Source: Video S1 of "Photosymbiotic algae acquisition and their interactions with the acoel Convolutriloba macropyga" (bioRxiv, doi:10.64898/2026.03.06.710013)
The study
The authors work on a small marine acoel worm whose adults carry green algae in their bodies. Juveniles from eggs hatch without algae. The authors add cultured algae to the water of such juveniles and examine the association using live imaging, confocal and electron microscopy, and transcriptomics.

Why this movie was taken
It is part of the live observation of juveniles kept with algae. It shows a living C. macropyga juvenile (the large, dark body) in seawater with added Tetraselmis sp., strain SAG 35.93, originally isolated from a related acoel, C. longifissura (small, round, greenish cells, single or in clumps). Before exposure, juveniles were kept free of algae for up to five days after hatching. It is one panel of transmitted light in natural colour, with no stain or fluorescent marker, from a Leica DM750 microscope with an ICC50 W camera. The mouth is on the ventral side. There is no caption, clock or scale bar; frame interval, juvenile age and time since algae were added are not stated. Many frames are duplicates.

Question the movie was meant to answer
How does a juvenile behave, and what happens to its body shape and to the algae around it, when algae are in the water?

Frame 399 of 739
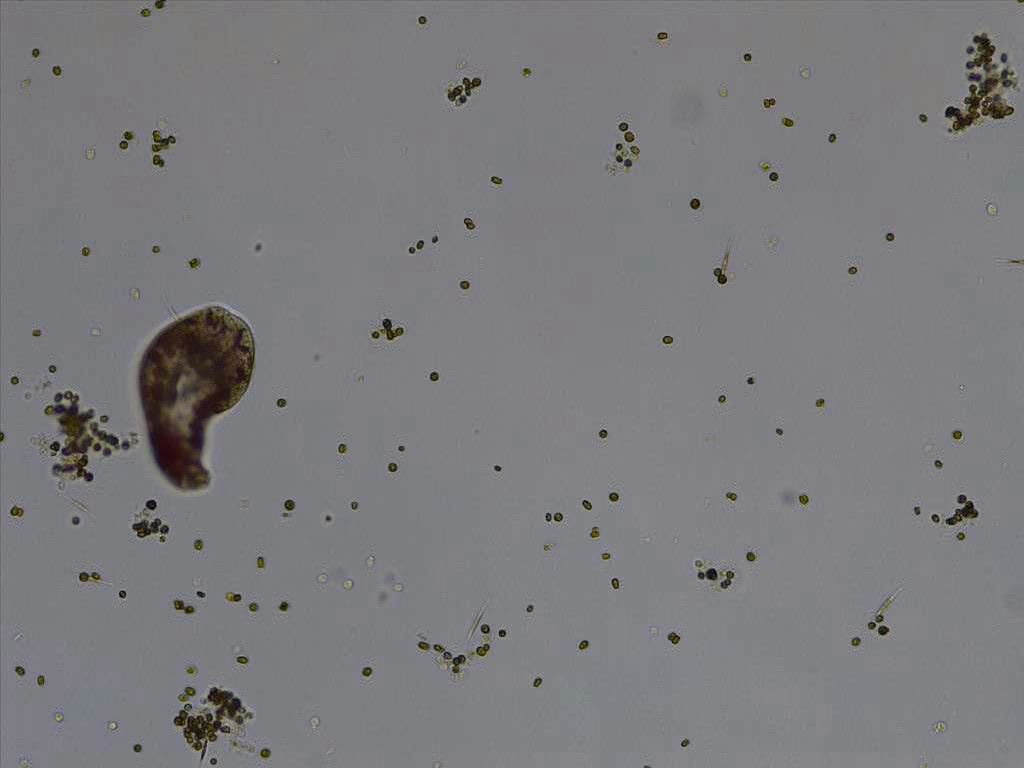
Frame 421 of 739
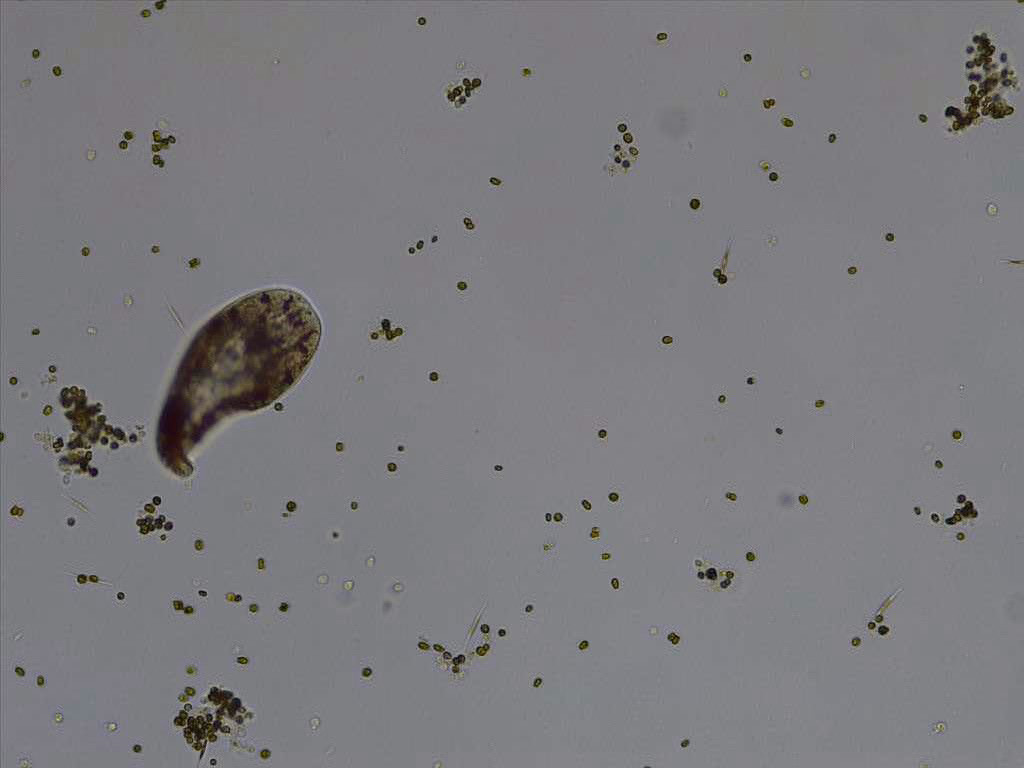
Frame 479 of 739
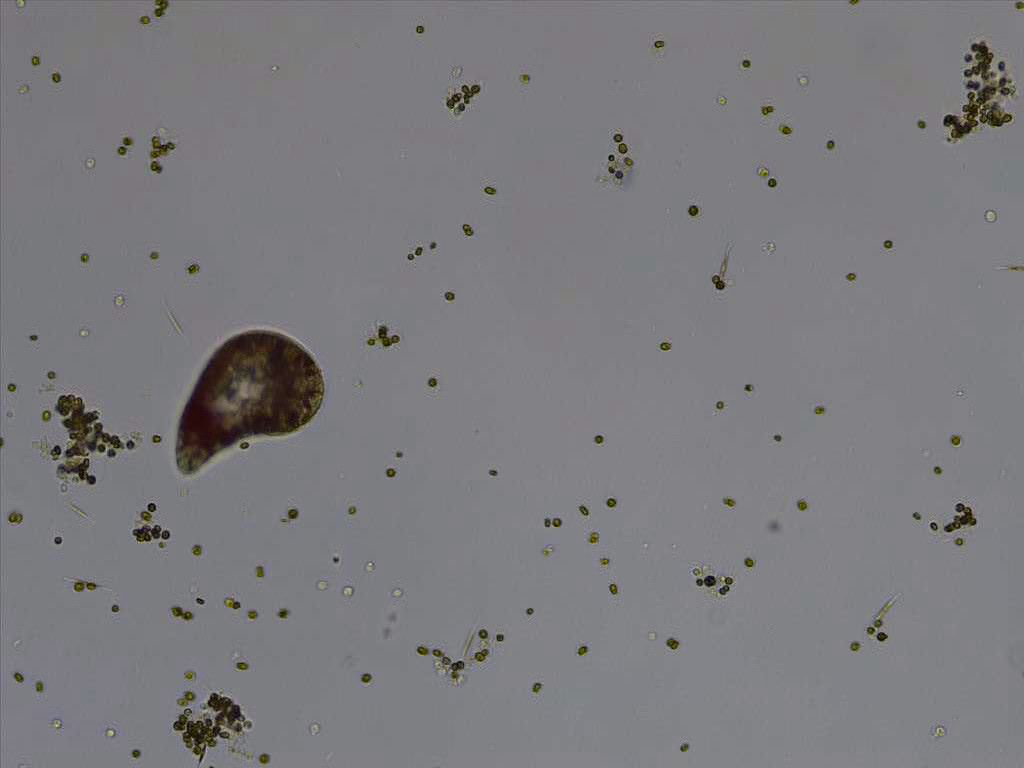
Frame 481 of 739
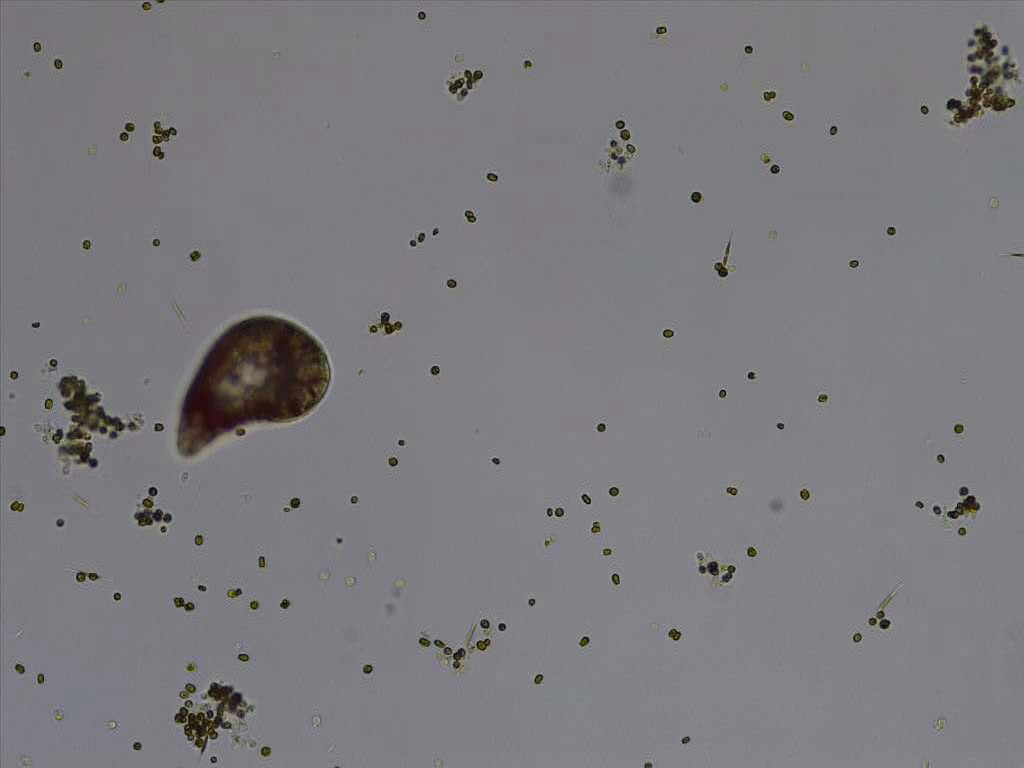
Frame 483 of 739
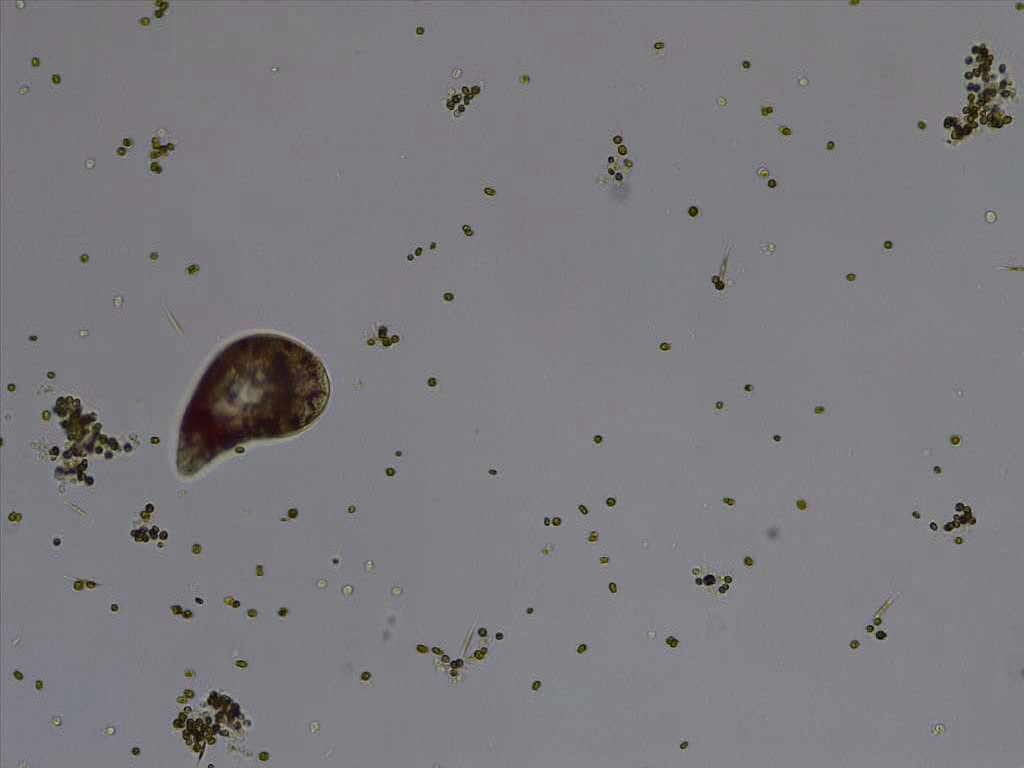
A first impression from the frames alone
Inflow may reach two to three body lengths, mainly in water above the glass. Seen: one defocused cell starts well over two body lengths ahead at about 380. It creeps in, speeds up as distance falls, and passes the flank at about 570. A second follows a similar inward path from about 591, also speeding up. Settled algae near both paths stay put. Inference: the ciliary current has a much larger capture zone than the notes' 'more than a body length', but it reaches only cells lifted off the glass, where wall drag is weaker. Two cells with similar distance-speed histories make directed swimming less likely. If right, a nearly stationary juvenile could sample a large volume for rare symbionts.

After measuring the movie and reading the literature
Young worm pulls drifting algae from far ahead
In two movies, a baby acoel worm draws drifting algae toward its front end from about two to two and a half body lengths away, while algae lying on the glass at that distance hardly move; one alga followed all the way was swept past the worm and not caught.

What cannot be settled comes first. The movie has no clock, scale, beads, anaesthetised worm or matched worm-free field, so what drives the water, how fast, and to what end are untested.

What is seen is clear. Two blurred algae approach a Convolutriloba juvenile that barely travels. The first starts 2.7 body lengths from its edge at frame 387, creeps at about 1 px/frame, and reaches 14 px/frame as it skims the flank at 567-571. The second closes from 2.5 to 1.2 body lengths, also accelerating. Among moving tracks ahead of the worm, 7 of 7 (6 cells) went inward at 2-2.5 body lengths; at 2.5-3.2 it was 5 of 6 tracks, about 3 of 4 cells; beyond that, 1 of 2. Behind the worm, 8 of 10 went outward at 1.25-2 body lengths. This is water passing from front to back.

Is the worm the pump? Video S2 says yes: another juvenile draws suspended cells from up to 2.8 body lengths, accelerating about tenfold or more in the best tracks, above settled algae that do not move. In S1, worm heading explains more motion than steady drift (0.61 versus 0.41), and 0 of 63 shifted headings did as well. Three far cells, in four tracks, all turned the same way as the worm. But single-cell fits did not beat shifted headings, a slow drift is also present, and beyond three body lengths drift fits as well or better. S3 gave no support; S4, worm-free but on another microscope, shows no moving cells.

Two parts of the reader's interpretation fail. Settled algae are not immune: 24 of 60 within about 1.2 body lengths moved more than 10 px, against 0 of 33 at 2.4-3.2. Height extends the reach but is not decisive, and wall drag cannot be told from sticking. 'Capture zone' is also too strong: the one cell followed through, A, was swept past, and no ingestion was seen.

The preprint already reports flow of medium and algae toward the animal, likely by cilia, in S1 and S2, and says this alga does not swim. Figures 1, 2 and 6 plot uptake and a model, not flow. The nearest paper opened, on pilidium larvae, shows swimming cilia doubling as a feeding current; ciliary recruitment of symbionts is known in squid. What is left is a measured reach and through-flow in one more animal. Beads at known heights with live, anaesthetised and absent worms would test the cause; ingestion counts would test the purpose.

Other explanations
Ambient convection as sole cause: 0.05; as an added component 0.6. For: fitted drift, non-turning cells at 4 BL, S3 drift. Against: inward ahead and outward behind, steep acceleration, S2, pooled heading test.
Directed algal swimming: 0.02. Against: outward tracks behind; the paper says this strain is always non-swimming.
Worm merely moving toward cells: <0.02. Cell speeds are in image coordinates, up to 14 px/frame, while the worm shifts about 200 px in about 350 frames.
Sinking as main cause of sharpening: not separable from downward inflow; cannot explain acceleration toward the body.
Dedicated feeding current versus ordinary flow of a hindered ciliated swimmer: NOT separable; I favour the ordinary by-product (0.7).

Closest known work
Source preprint (opened): same flow, same movies, unmeasured in the passages read.
PMC3751302, pilidium larva (passages opened), nearest: external ciliation 'creates a swimming and feeding current' that carries suspended algae past the body. Differs: planktonic nemertean larva, no symbiosis.
PMC9632347, squid-Vibrio (passages opened): host ciliary flow recruits environmental symbionts, volume processed estimated. Differs: bacteria, dedicated organ.
Abstract openings only: PMC5215566 (flagellate flow fields), PMC5070036 (held Volvox), PMC10560497 and PMC4183113 (acoel symbioses).
Left as new: for this juvenile, the measured reach of about 2-2.5 BL ahead, weak effect on settled cells, and through-flow. Long-range flow from a held low-Reynolds swimmer, damped at walls, is established knowledge.

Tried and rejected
Registration and duplicate checks. Automatic linking gave 76 tracks, some duplicated per cell (A, B and 5/63 are split) or joining different cells, so track counts exceed cell counts. First tracker for A locked on a settled cluster. First pooled worm-axis model with slow and edge tracks barely beat drift (0.28 vs 0.25); the 0.61 vs 0.41 result followed a selection of moving tracks made afterwards. Single-cell heading fits failed against shifted headings. Reach beyond about 2.5 BL is not claimed. First S2 mask failed and was replaced. My earlier phrase 'sends most out behind' was dropped: only A was followed from arrival to departure.

